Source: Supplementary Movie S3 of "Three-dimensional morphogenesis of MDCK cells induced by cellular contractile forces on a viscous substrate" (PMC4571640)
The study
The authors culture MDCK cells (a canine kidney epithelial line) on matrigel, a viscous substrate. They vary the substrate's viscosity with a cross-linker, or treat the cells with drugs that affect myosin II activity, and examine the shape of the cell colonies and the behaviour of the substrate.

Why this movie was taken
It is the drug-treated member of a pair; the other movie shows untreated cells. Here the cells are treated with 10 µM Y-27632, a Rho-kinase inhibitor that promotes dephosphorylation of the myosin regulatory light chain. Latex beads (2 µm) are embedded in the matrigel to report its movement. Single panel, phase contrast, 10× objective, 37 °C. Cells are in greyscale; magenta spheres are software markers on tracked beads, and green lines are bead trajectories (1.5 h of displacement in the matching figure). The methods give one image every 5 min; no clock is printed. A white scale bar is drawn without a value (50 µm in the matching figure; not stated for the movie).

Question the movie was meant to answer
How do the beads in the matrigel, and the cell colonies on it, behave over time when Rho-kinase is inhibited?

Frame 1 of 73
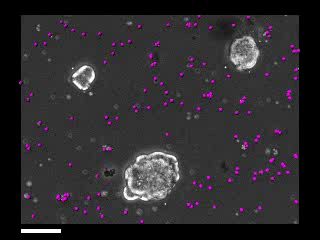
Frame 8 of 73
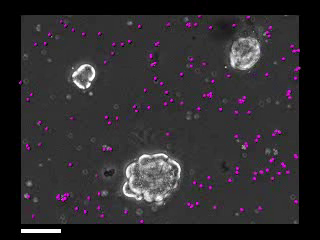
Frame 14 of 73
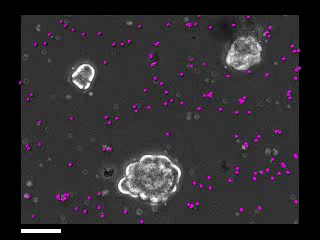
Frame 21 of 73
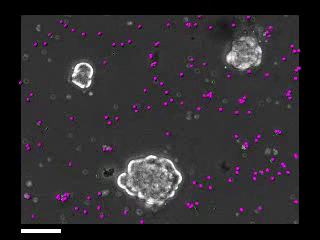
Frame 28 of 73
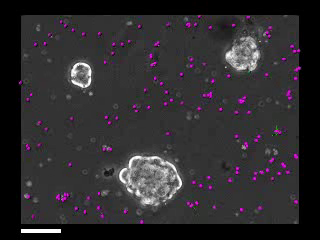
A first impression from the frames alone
Neighbouring colonies rotate in opposite senses under Rho-kinase inhibition without stirring the gel. Seen: rim features and interior texture of the large and compact colonies shift clockwise together. The small cluster's lobes go counterclockwise, by more than half a turn by the end. Beads and a particle beside the turning edges are not swept round. Established: epithelial groups, including MDCK, can rotate coherently in either sense (the notes cite PMC9943890). Inference: cohesive rotation needs much less sustained myosin-driven pulling than matrigel flow does. Each colony also seems to choose its own direction, so no shared gel swirl drives it. The background predicts changes in shape and bead motion, not rotation.

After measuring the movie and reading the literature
Drug-treated cell colonies turn in still gel
In one film of kidney-cell colonies with Rho-kinase inhibited, all three colonies turned, one counterclockwise and two clockwise, while the visible gel around them did not turn with them.

What cannot be tested comes first. There are no labelled nuclei, no second Y-27632 film, no usable untreated partner and no measure of remaining myosin activity. Cause and mechanism are therefore open.

What is seen is simple. In one field of MDCK colonies on bead-loaded matrigel with 10 uM Y-27632, 3 of 3 colonies turn. The small cluster turns counterclockwise by about 264 degrees in its interior and 286 at its rim, its interior speeding up about eightfold from first to last third. The compact colony turns clockwise, 149 degrees inside and 181 at the rim. The large colony turns clockwise by only 46-55 degrees and has stopped by the last third (kymographs; frames). Synthetic turns are recovered exactly and background patches read zero. Because interior and rim move together, bulges running round a still group are unlikely, but the rim is faster in all three, so the colonies are not rigid.

The visible gel does not turn with them. From start to end, the ring at 1.3-2 radii rotates 0.1-0.2 degrees, and well-matched beads shift by at most a pixel. Evidence is strong beside the small cluster (correlation 0.90) and weaker beside the large and compact ones (0.50 and 0.65). In the nearest ring those two show -0.3 and -0.8 degrees, in the colony's sense, at low correlation; by the small cluster it is -0.6, against its sense. Gel beneath the cells was not measured. Opposite senses in one field exclude drift and argue against a shared swirl. The film spans 6 h at 5 min per frame.

In the viscosity-series films, S4 and S5 colonies also turn, both clockwise, by about 107-156 and 131-196 degrees, but with noisy tracking. The S6 zero was taken about an off-centre point and is not a clean negative. S2, the matched film, was not measurable. Whether the drug slows, spares or speeds rotation is unknown.

The observation stands, corrected for the large colony's stop. The interpretation is partly supported: turning continues when gel hauling is nearly halted. A lower myosin requirement is inference, since the source reports phosphorylation reduced, not absent. Independent choice of direction is not shown by three colonies.

The source text passages and Figs 3-4 do not report rotation; other figures and the supplement were not seen. The nearest opened paper, PMC9943890, reports disc-like rotation of T84 colonies in either sense; PMC6514079 reports rotating organoids in Matrigel and tests the same drug dose. What remains new is the side-by-side comparison of turning colonies and still beads.

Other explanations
1. Bulges travelling round a still group: predicts a still interior. Interior turned 264 vs 286, 149 vs 181, 46 vs 55 deg at the rim. The rim excess means some sliding or bulge travel may add to it. About 0.12.
2. Stage rotation, drift or display artefact: opposite senses in the same frames, background 0.000-0.005 deg/frame. Below 0.01.
3. Gel swirl: surrounding ring still at 1.3-2R; about 0.03. Liquid flow above the gel pushing a loosely attached colony: not directly excluded, about 0.05.
4. Drug only partly effective: beads are nearly still, unlike S2, so it acts, but residual contractility could drive the turning. About 0.5; not separable from the contractility inference here.
5. Rotation caused by the drug: not required if the S4 and S5 turning (noisy) is accepted; enhancement or slowing by the drug cannot be tested.

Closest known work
Nearest opened: PMC9943890 (passages): T84 colonies rotate like discs, angular speed falling with size, either sense equally likely; cites MDCK rotation in circular patterns and in lumen-forming aggregates. Same: cohesive rotation in either sense. Differs: cell line, no Rho-kinase inhibition in the passages read, no bead-loaded gel.
PMC6514079 (passages): chick intestinal organoids in Matrigel mostly rotate; 10 uM Y-27632 did not completely abolish migration but prevented fusion. Same gel, drug and dose. Differs: organoids, embedded; rotation under drug not stated in the passages read; no beads.
PMC3277511 (Tanner 2012): tried, not open; its inhibitor tests unchecked. PMC4686989: abstract only. Ferrari 2008 and Marmaras 2010 (MDCK aggregates): seen only as references; a prior ROCK test may be there.
Left as new: side-by-side view of turning MDCK colonies and non-turning beads under Y-27632, in one field.

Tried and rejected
Bead tracking by intensity: the tracker jumped onto colony edges (excursions 11-12 px, apparent turns of -7 to -26 deg); replaced by template matching. There the compact SW dot (corr 0.13-0.17) was discarded and the dot below the large colony (0.66-0.67) and ring SSE at mid-film (0.42) are weak.
Green trail near the compact colony as gel flow: appears abruptly, lasts the tail length, reappears; probably a marker swap (inference).
First segmentation of S4-S6 returned nothing; replaced by guided centroids, off-centre for S6.
Speed versus size: small is fastest and large slowest, but n = 3 and speeds change with time, so no claim.

